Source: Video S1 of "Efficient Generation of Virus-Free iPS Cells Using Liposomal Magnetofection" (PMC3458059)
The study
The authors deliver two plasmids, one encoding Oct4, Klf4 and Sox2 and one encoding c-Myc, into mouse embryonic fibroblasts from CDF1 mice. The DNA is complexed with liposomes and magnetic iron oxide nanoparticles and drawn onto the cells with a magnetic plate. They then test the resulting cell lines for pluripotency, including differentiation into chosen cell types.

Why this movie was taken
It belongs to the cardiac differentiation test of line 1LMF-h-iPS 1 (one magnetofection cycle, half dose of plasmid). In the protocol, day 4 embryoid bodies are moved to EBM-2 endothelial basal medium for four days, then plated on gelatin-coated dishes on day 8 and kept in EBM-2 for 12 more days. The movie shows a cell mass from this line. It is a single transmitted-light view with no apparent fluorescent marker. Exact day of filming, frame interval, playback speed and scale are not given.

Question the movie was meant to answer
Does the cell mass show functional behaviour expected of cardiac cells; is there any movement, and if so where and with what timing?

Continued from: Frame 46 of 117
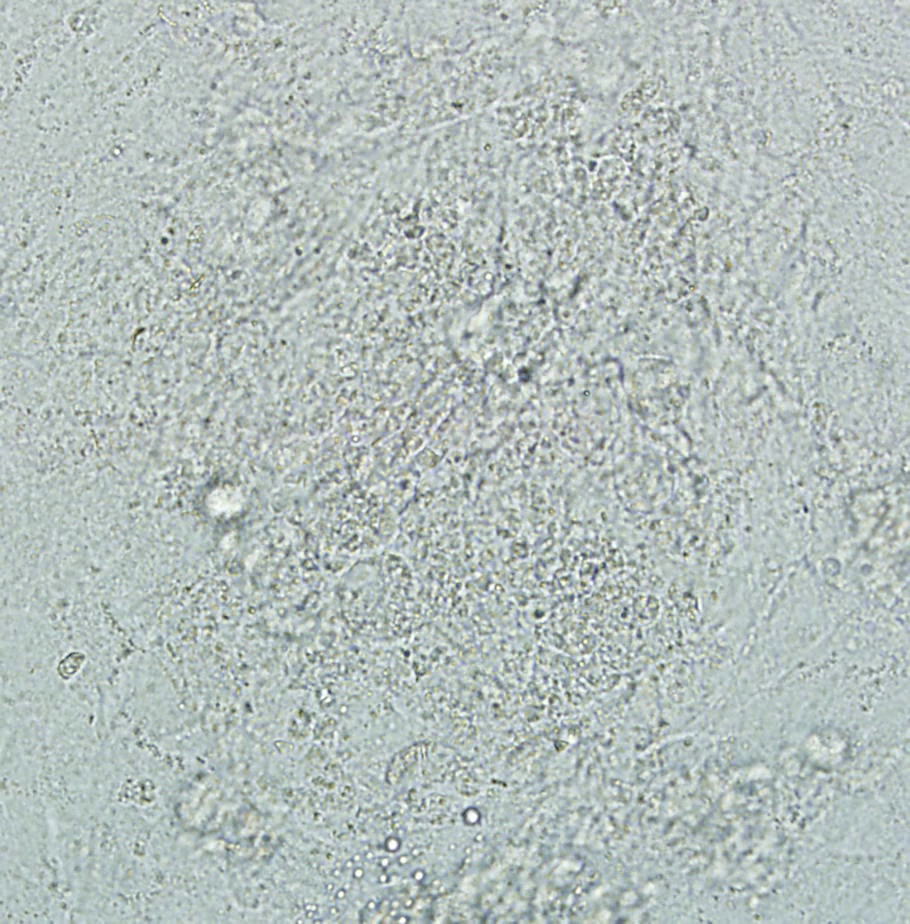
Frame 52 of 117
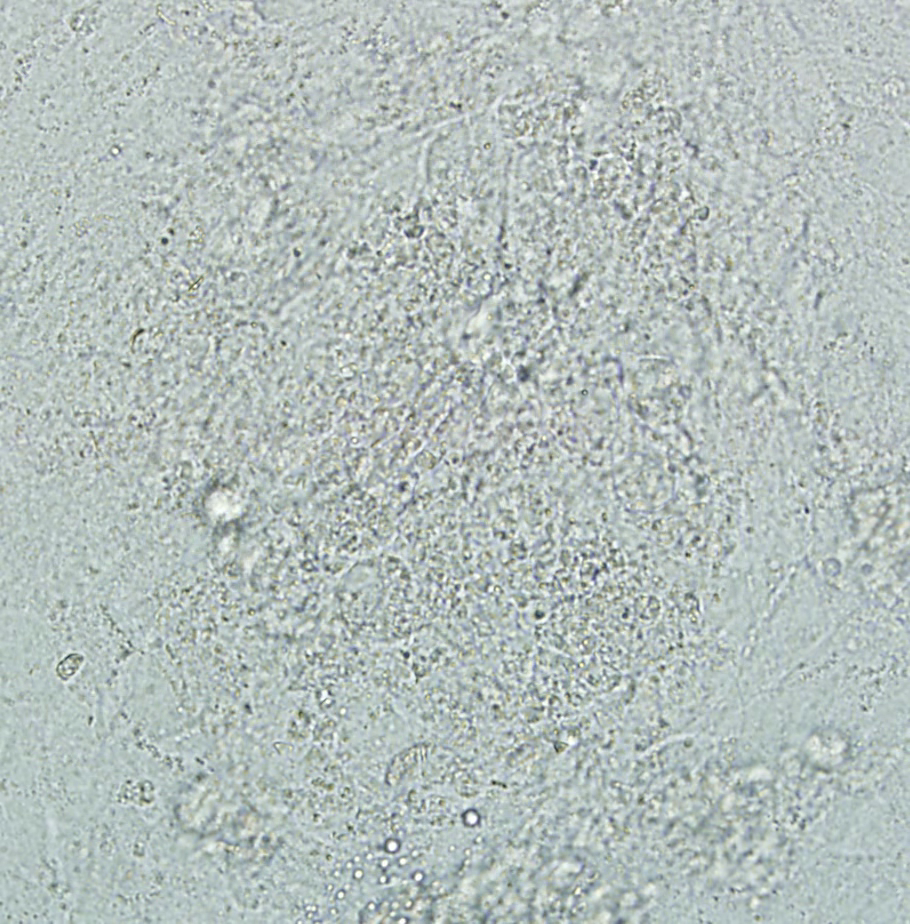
The contractile tissue stays close to full shortening through about frame 51, then starts to relax by frame 52, when roughly a third of the travel is undone. The vertical strand above the central cleft lengthens upward and the curved strand above the granular cells reappears, while the vacuole-like body and the round bodies below it move back outward. The outlying clumps, which were towed a little toward the core, also ease back by a smaller amount. The return shrinks with distance and points away from the core on every side, so it is recoil and not drift. The hooked strand across the cleft lags behind, as it did in the first relaxation. The dark spot below the cleft softens again, probably as the mound flattens out of focus.

Calcium is probably being cleared and cross-bridges are detaching, so stretched matrix and attached cells pull the tissue back. The same recoil came about 36 frames earlier, around frame 16, so both shortening and relaxation now repeat at one site. That favours beating over crawling or sustained contraction. Relaxation is incomplete: the cleft remains narrow and slanted.

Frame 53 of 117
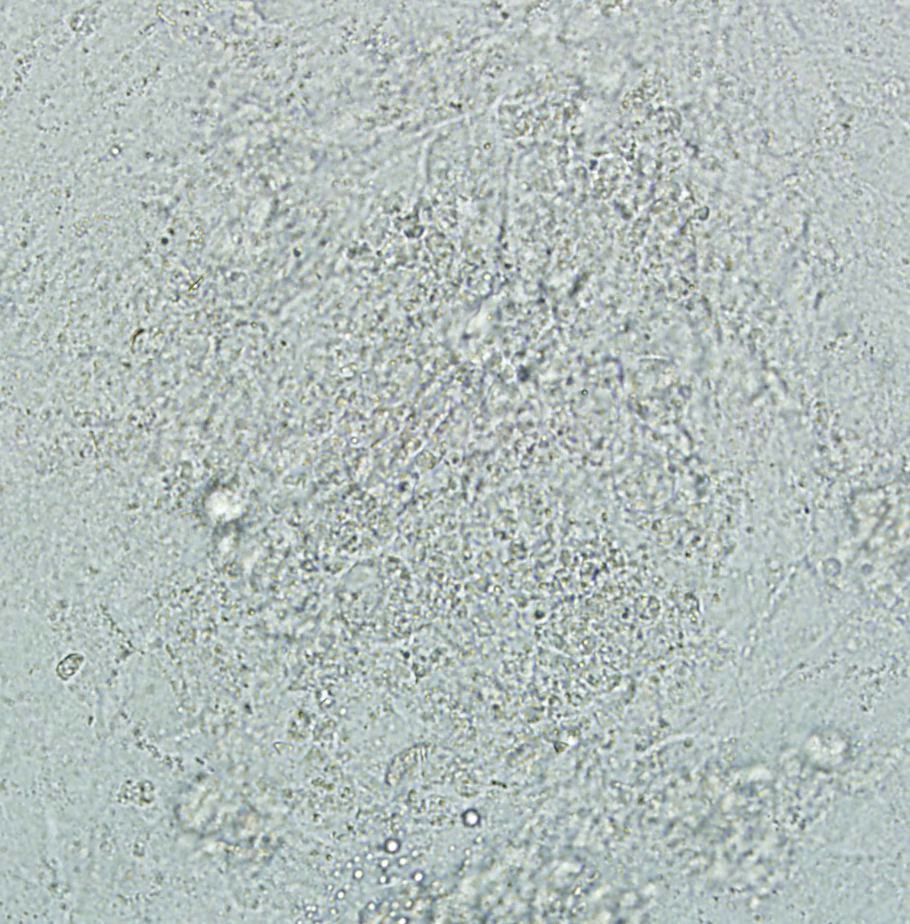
The contractile tissue shows no new state, because frame 53 presents the same view as frame 52. The unchanged vertical strand, narrow cleft, dark spot and vacuole-like body are therefore not a pause in relaxation, and nothing can be inferred about residual calcium or cross-bridges from this step.

The evidence for beating is unchanged: two shortenings at one site, each followed by recoil, with the second recovery still incomplete.

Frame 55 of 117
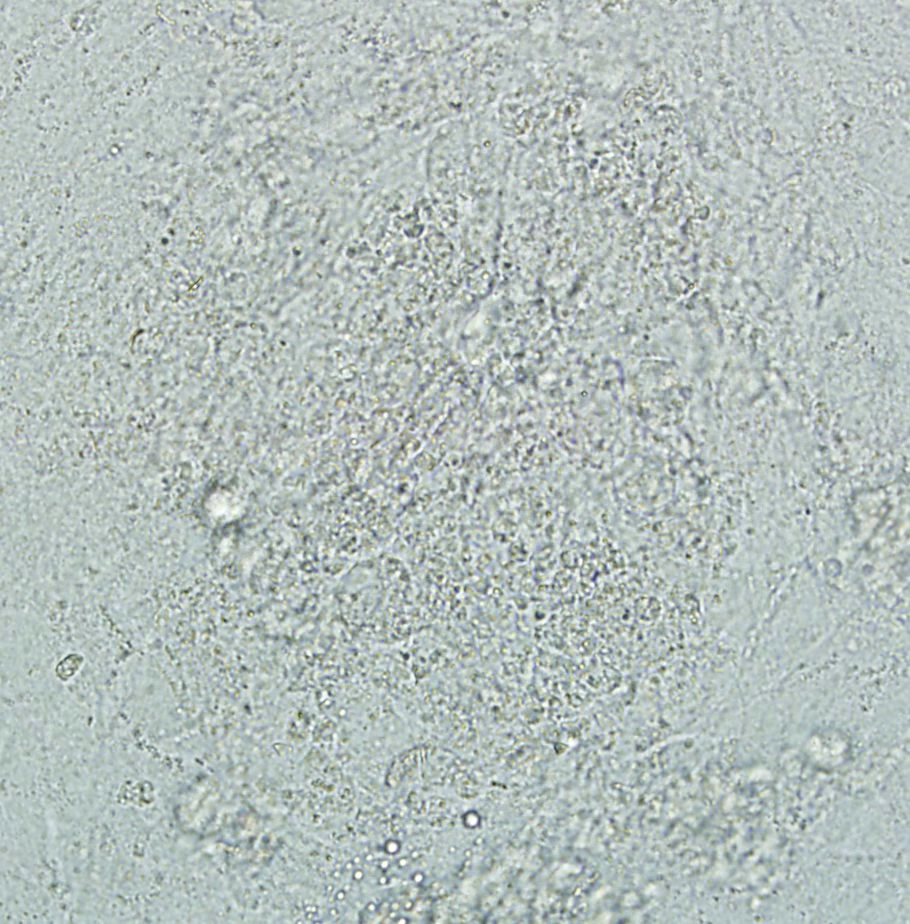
The contractile tissue continues to relax, with nearly two thirds of the second shortening now undone. Around the central cleft the bright opening broadens, the strand above it continues down to its rim with its lower end displaced sideways, and the dark spot just below loses definition. The vacuole-like body and the round bodies at the margin move farther outward, the granular cells at the upper right edge ease back up, and the late-relaxing hooked strand drops away from the cleft fastest of all. This tissue-wide return fits falling cross-bridge tension, probably as calcium is cleared and stretched matrix and attached cells recoil. Some texture change is probably the mound flattening through focus.

The same stage came near frame 19, about 36 frames earlier, so onset, early recoil and later recoil now all repeat at about that spacing. That suggests a stereotyped contraction cycle. Rhythm still needs a third onset, perhaps near frame 80.

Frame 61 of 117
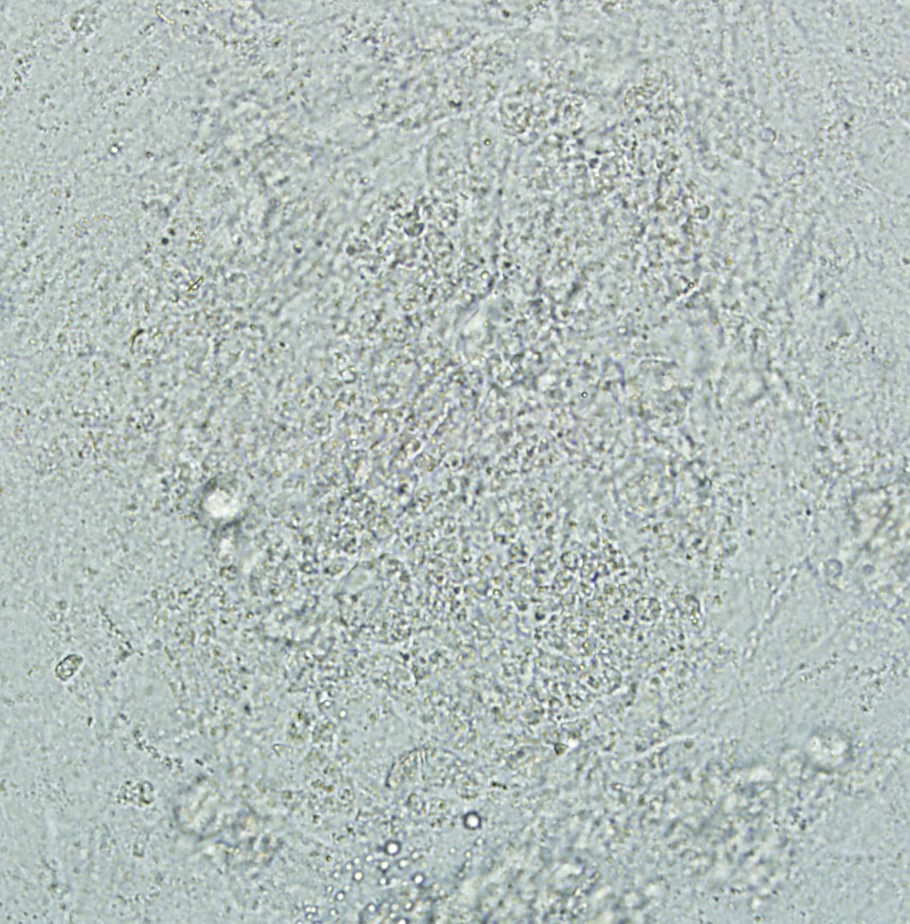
The contractile tissue goes through the slowing tail of its second relaxation, with no new shortening. The remaining displacement shrinks from about a third of the peak at frame 55 to little more than a tenth at frame 61. The vacuole-like body and neighbouring round bodies still ease outward while the vacuole-like body becomes rounder; the central cleft stays open with a smoother rim, and the strand above it loses contrast as the upper core drifts back up.

The mound is probably flattening as the last force-bearing cross-bridges detach, while calcium returns to its resting level and elastic matrix takes up the slack; a slight focal shift could contribute. The same decelerating return ended the first cycle by frame 28, so the slow tail repeats too. That supports two discrete twitches, each with quick shortening and slower recovery, over sustained contraction. A third onset is still needed to judge rhythm.

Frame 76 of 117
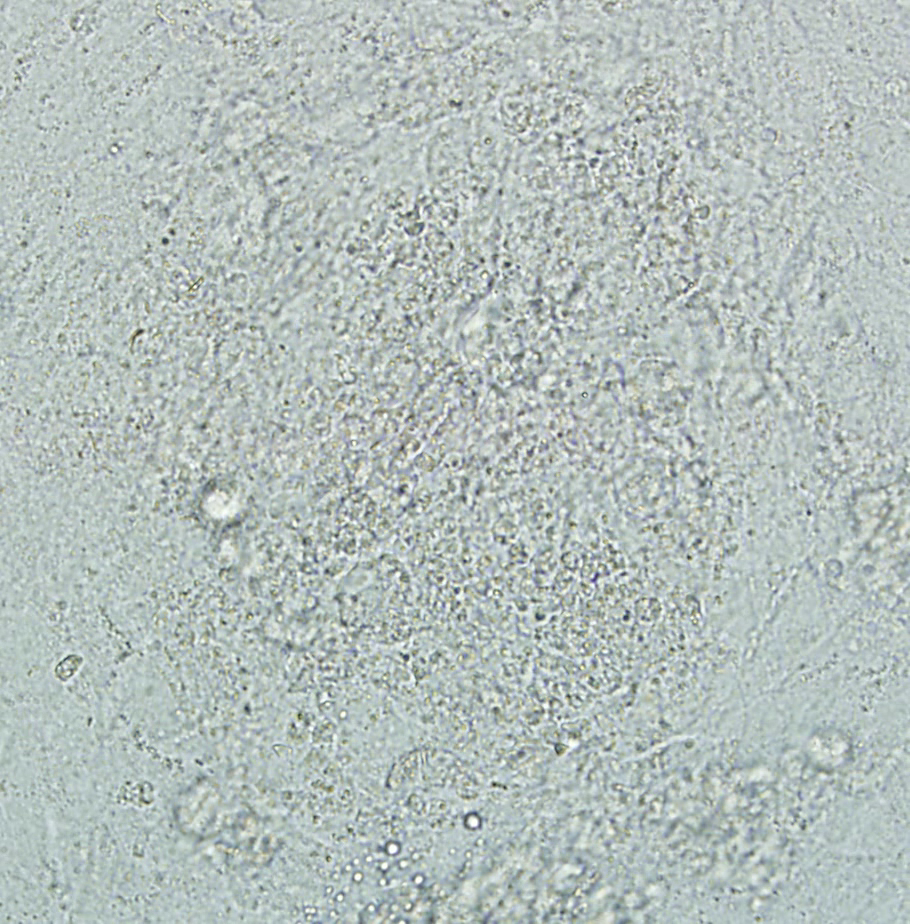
The contractile tissue finishes its second recoil and then rests, with no third shortening yet. A last tenth or so of the displacement creeps out slowly, most visibly at the vacuole-like margin, and is gone by about frame 73. After that, the central cleft, the strand above it and the granular cells of the lower core keep their places. The creep is outward and slows to a stop, as expected from viscoelastic recovery and not from crawling or a gradual new contraction.

Mechanical rest need not be electrical rest. In cardiac pacemaker cells, inward currents and small calcium releases slowly depolarise the membrane between beats without producing visible force. If pacemaker-like cells drive this patch, they are probably approaching threshold now, while their neighbours hold low calcium and few force-bearing cross-bridges.

A spacing of about 36 or 37 frames would put the next onset near frame 80, so this stillness fits the proposed rhythm but does not yet test it.

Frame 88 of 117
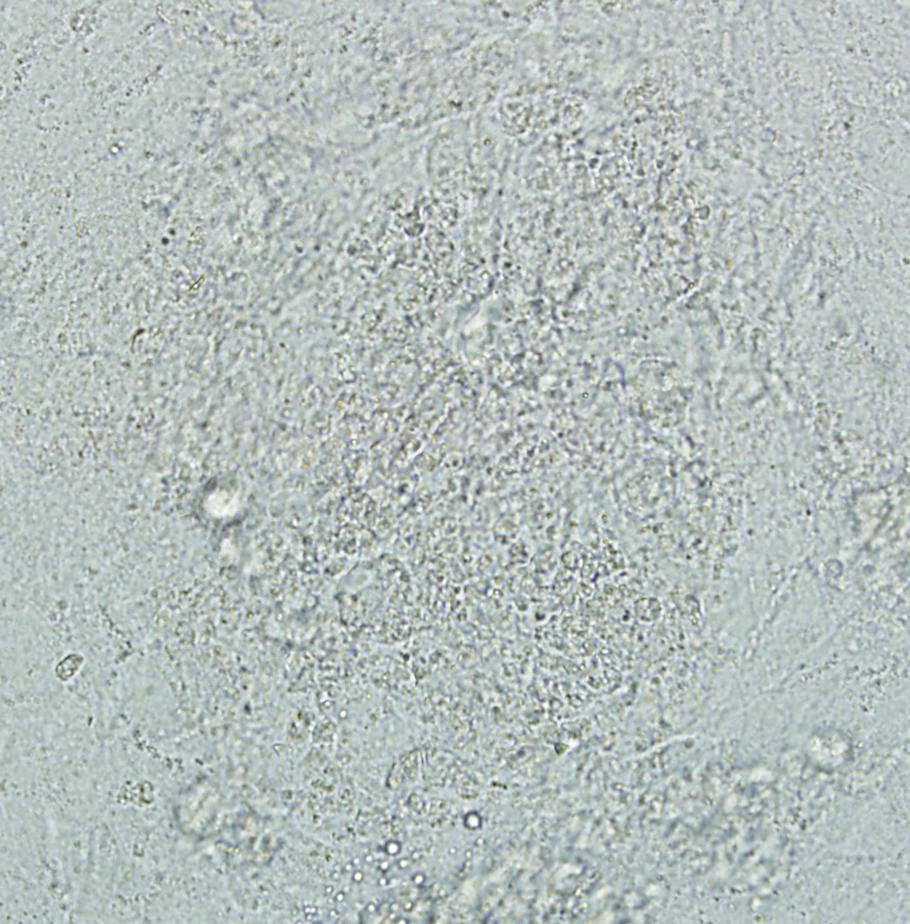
The contractile tissue outlasts its predicted beat, staying at rest through frame 87, and then begins a third shortening by frame 88. This view catches the earliest stage yet, at less than a fifth of the full travel. The vacuole-like body moves coreward and granular cells in the upper core and at its upper right edge move down, while the hooked strand across the cleft has not moved at all. The straight tracks across the upper mass reappear and the granular texture beside them softens, as at the earlier onsets. Opposing shifts at the margin and the upper core favour a true pull over a focal shift.

Movement that starts on the vacuole-like side and the upper core before the far side of the cleft suggests that excitation reaches those cells first, although uneven stiffness could also delay one side.

My forecast of an onset near frame 80 was wrong: the second interval is nearer 45 frames than 36, so the beating is repetitive but not strictly regular. Beat intervals also fluctuate in clusters of cultured mouse cardiomyocytes (PMC8178324). Here, pacemaker-like cells may have depolarised more slowly, or excitation may have failed to recruit the patch earlier.

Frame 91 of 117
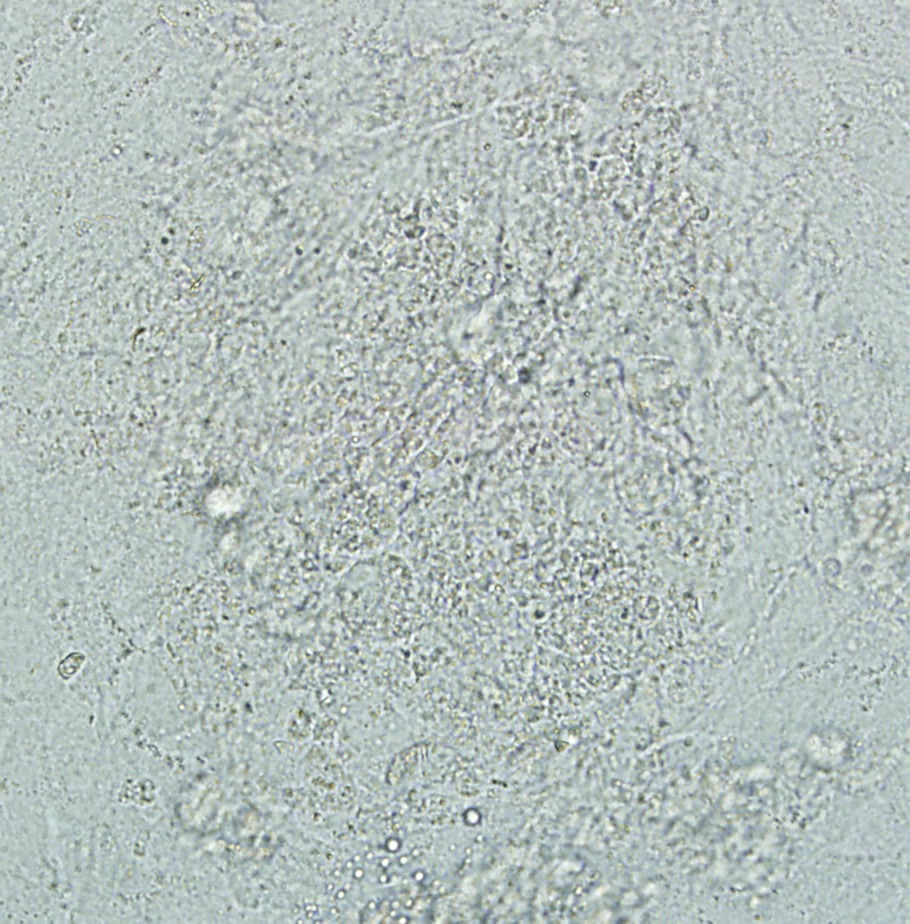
The contractile tissue is now clearly in its third shortening, with more than nine tenths of the full travel reached by frame 91. The upper core moves down toward the central cleft while the hooked strand below it, still motionless at frame 88, now moves up. The vacuole-like body and the round bodies at the lower margin are drawn strongly coreward. The cleft narrows and distorts, and the dark spot beneath it sharpens, probably as the mound thickens into focus. This convergence rules out a focal shift alone. The hooked strand is still short of its full excursion, so the far side of the cleft again trails the vacuole-like side.

The same sites crowd together as at frame 46, about 46 frames later, whereas the previous interval was about 37. A variable interval with a stereotyped pull suggests that pacemaker timing, or conduction into the patch, varies while the coupled contractile cells respond alike each time. This favours spontaneous, somewhat irregular cardiomyocyte-like beating, although movement alone cannot prove cell identity. The third recoil is still to come.

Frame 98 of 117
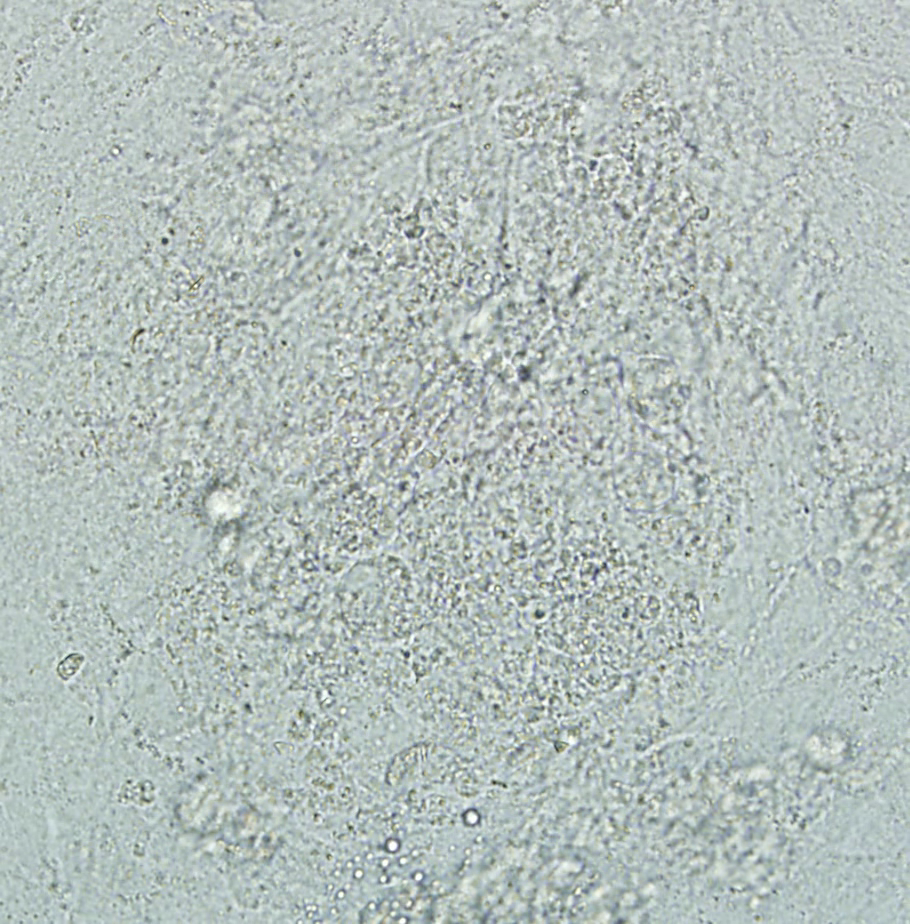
The contractile tissue stays at its third peak through about frame 96, then begins to recoil by frame 97, giving back roughly a quarter of its travel. The vertical strand above the central cleft lengthens upward, the curved strand above the granular cells reappears, and the vacuole-like body eases outward. The outlying clumps, towed inward a little by the pull, ease back too, while the hooked strand across the cleft stays near full excursion and is again the last to let go. The cleft remains narrow and slanted, so relaxation has only started, probably as calcium is cleared, cross-bridges detach and stretched matrix pulls the tissue back.

The patch spent about nine frames from visible onset to first clear recoil, close to the six to nine of the earlier cycles, although the rest before this pull was longer. In cardiomyocytes, the calcium transient and cross-bridge kinetics largely set twitch duration, whereas pacemaker depolarisation and conduction set the interval. A stable twitch with variable rest therefore fits spontaneous, irregular cardiomyocyte-like beating, although cell identity remains inferred.

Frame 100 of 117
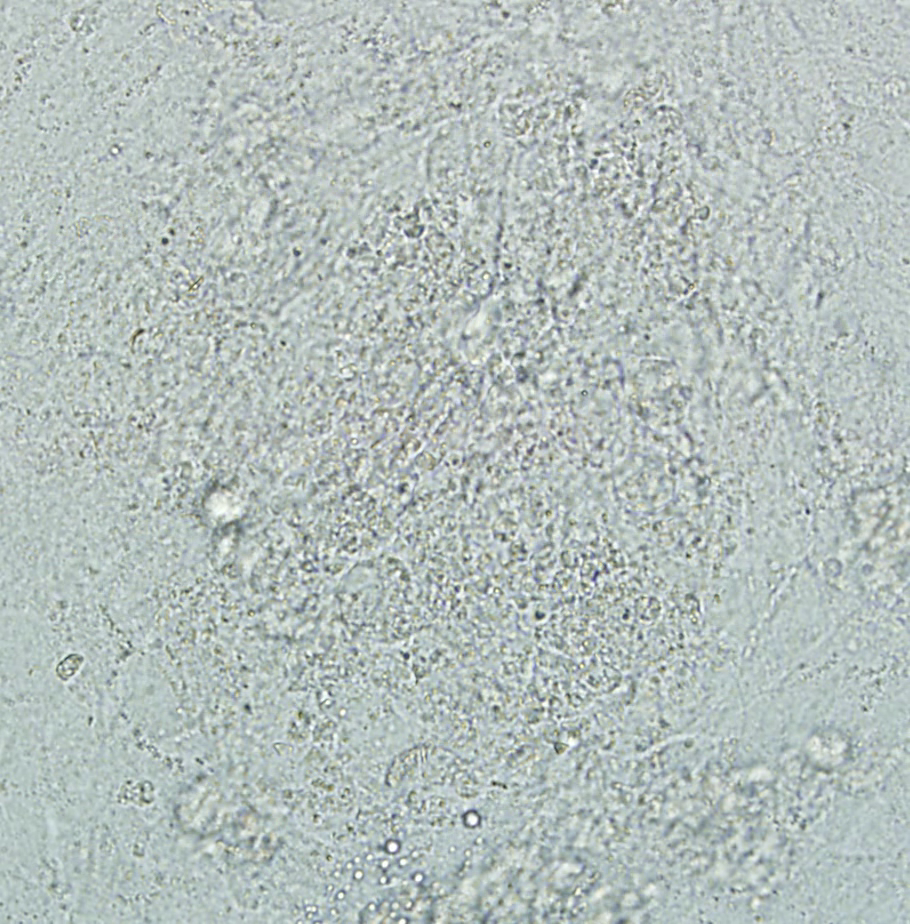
The contractile tissue is well into its third relaxation, with more than half of the shortening undone. Around the central cleft the bright opening broadens, and the strand above now runs down to its rim with its lower end shifted sideways. Granular cells above the cleft move up while the hooked strand and the thin bright line beside it ease down, so tissue spreads away from the cleft on both sides, as recoil predicts. The vacuole-like body and lower round bodies also keep moving outward by a clear step, so strain is being released across the whole mass. The dark spot below softens and the straight upper tracks fade, probably as the mound flattens out of focus.

This stage came about 12 frames after visible onset in both earlier cycles and does so again here, although the preceding rest was longer. Cross-bridge tension is probably falling as calcium is cleared, with stretched matrix reopening the cleft. The twitch therefore looks stereotyped, consistent with cardiomyocyte-like beating; final settling is still to come.

